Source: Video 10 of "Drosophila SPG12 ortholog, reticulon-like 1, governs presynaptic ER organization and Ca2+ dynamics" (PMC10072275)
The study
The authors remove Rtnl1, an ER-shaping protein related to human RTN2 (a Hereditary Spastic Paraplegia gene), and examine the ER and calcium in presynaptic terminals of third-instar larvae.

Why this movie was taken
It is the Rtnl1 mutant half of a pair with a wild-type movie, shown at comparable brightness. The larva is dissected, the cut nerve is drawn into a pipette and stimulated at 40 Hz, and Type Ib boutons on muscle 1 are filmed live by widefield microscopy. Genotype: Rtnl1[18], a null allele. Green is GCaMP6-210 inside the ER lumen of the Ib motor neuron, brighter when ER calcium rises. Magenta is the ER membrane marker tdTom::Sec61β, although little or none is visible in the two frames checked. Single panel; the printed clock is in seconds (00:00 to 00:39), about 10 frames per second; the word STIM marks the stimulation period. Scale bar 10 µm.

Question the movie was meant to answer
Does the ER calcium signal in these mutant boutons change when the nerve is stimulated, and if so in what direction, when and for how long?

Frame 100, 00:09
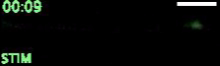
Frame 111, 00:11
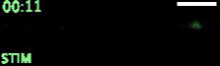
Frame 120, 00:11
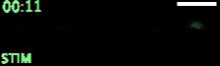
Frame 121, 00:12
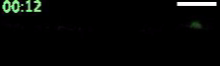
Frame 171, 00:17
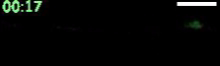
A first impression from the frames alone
ER lumenal signal falls during the 40 Hz train and refills over about five seconds in the Rtnl1-null terminal. Seen: GCaMP6-210 in the bright bouton falls by about a quarter on this display during the second half of the train, stays low to about 00:13 and is within a tenth of its pre-train level by 00:17. The bouton does not move, and Sec61β falls much less. The brighter version of the recording gives a 12 to 15% fall, so the sign and timing are firmer than the size. Known: fly motor terminals usually show a lumenal rise, and a sharp decrease is a minority response [PMC7438849]. Inference: spikes cause net ER release through ryanodine or IP3 receptors, which normal uptake would mask and the mutant's weaker uptake does not. Fast trains also acidify boutons [PMC4282566] and acid dims GCaMP, so part of the fall may be pH.

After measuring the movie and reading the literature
Mutant nerve endings' ER loses signal during firing
In one filmed fly nerve ending lacking the ER-shaping protein Rtnl1, the calcium-sensor signal inside the ER of a big bouton dips during 40 Hz stimulation and climbs back over several seconds, a dip the source paper already plots and describes.

What the movies cannot decide comes first. They contain no lumenal pH sensor, no channel or pump block, and one mutant Ib recording, so cause and frequency rest on the paper or stay open.

The dip itself is real. In the bright bouton the lumenal calcium sensor holds near its pre-train level for roughly the first second of the 40 Hz train, then falls to a trough about 1.5 seconds in (26% on this display). It is the largest step in the file. The bouton stays put. Video 10 is shown so dark that dim pixels are lost; in the brighter version the bouton falls 11 to 16%. There, all four regions fall below every pre-train window, one only just, while the ER membrane marker stays within its range in all four. In Video 10 the marker does fall by about a tenth, probably from clipping. Half-recovery comes about 1.5 to 2.5 seconds after the trough, near baseline by 00:17 only if bleaching is corrected.

In the matched wild-type Ib movie none of three boutons dips; all rise. The mutant Is movie dips clearly in two of three regions. The wild-type Is movie is lower in all four, but only one reaches p<0.05. The paper's Figure 6 shows the Is dip in both genotypes, so dipping is not peculiar to the mutant.

The paper says all this. It reports that losing Rtnl1 often makes the initial decrease appear in Ib terminals and cites Videos 10 and 11. Figure 7D plots individual dips and recoveries, found in over half of mutant terminals; Figure 7E gives p=0.013 for genotype. Several mutant terminals simply rise, and the mean traces in Figures 7C and 9 show no dip. An earlier paper with the same sensor saw such decreases in about a tenth of nerves.

The likeliest cause is net calcium release exposed by weak uptake, which is inferred. Unchanged minima with reduced uptake in Is terminals fit this. Ryanodine, IP3 receptors and SERCA are untested. Acid dimming is a fair rival: these boutons acidify by about 0.1 pH at 80 Hz, and the mutant Ib signal keeps falling just after the train, as acidification would. I had argued that the mutant Is signal recovers within the train; tested, that is not significant (p=0.1 to 0.34), and I withdraw it. What remains against acid is that wild-type Ib takes in more cytosolic calcium yet does not dip, though strong uptake could hide it. The first reader saw correctly; the finding is already published, with this movie as its illustration.

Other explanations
1) Acid dimming of GCaMP. About 25% as main cause, about 45% as minor contributor (inference). For: these boutons acidify by about 0.1 pH at 80 Hz for 2 s (PMC4282566); acidification peaks around when cytosolic calcium has recovered, and the V11 bouton likewise keeps falling after the train (-6%, -9%, -12% at frames 109-112, 117-120, 121-130). My earlier counter-argument, that the mutant Is signal recovers during the train, failed its test: V8 main bouton -32% to -14%, p=0.1, then -19%; other two regions p=0.17 and 0.34. Against: cytosolic calcium entry is larger in WT Ib than mutant (Fig 5D), so WT should acidify more, yet 0 of 3 boutons dip; a strong WT uptake could hide it, so this is not decisive.
2) Movement or defocus. About 4%. Against: centroid stable, red flat in 4 of 4 V11 regions, no red fall in V13. For: the V10 red fall. 
3) Display clipping and compression. Explains the extra depth and probably the red fall in V10, not the dip; about 2%. 
4) Bleaching. About 1%; abrupt, and recovers. 
5) Other (sensor redistribution, quenching): about 3%.

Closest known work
PMC10072275 (opened; the source): same dip, genotype, sensor, frequency and this very movie; plotted depth is smaller. Nothing in the observation is left as new. 
PMC7438849 (opened by passages): same sensor; around 10% of nerves showed small sharp decreases right after stimulation, more often in axon than NMJ. Its mutants lacking reticulon and REEP proteins showed a larger evoked rise, opposite to the 2023 uptake result. 
PMC4282566 (opened by passages): acidification of about 0.1 pH in the cytosol of fly motor boutons at 80 Hz; not ER lumen, not this mutant. 
PMC7837115 (not opened, abstract opening): excess tubular axonal ER raises excitatory transmission in mouse; related only.

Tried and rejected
Movement and defocus. Repeated frames (none). V10 as a size estimate (dark display; transfer). A mutant-only effect (V8 and V7 Is movies, Fig 6). Within-train recovery in V8 as evidence against pH: tested, p=0.1 to 0.34, withdrawn. WT Is dip as firm evidence from V7: only 1 of 4 regions at p<0.05, so Fig 6 carries that point. Automatic STIM detection gave a false frame 31 in V7.

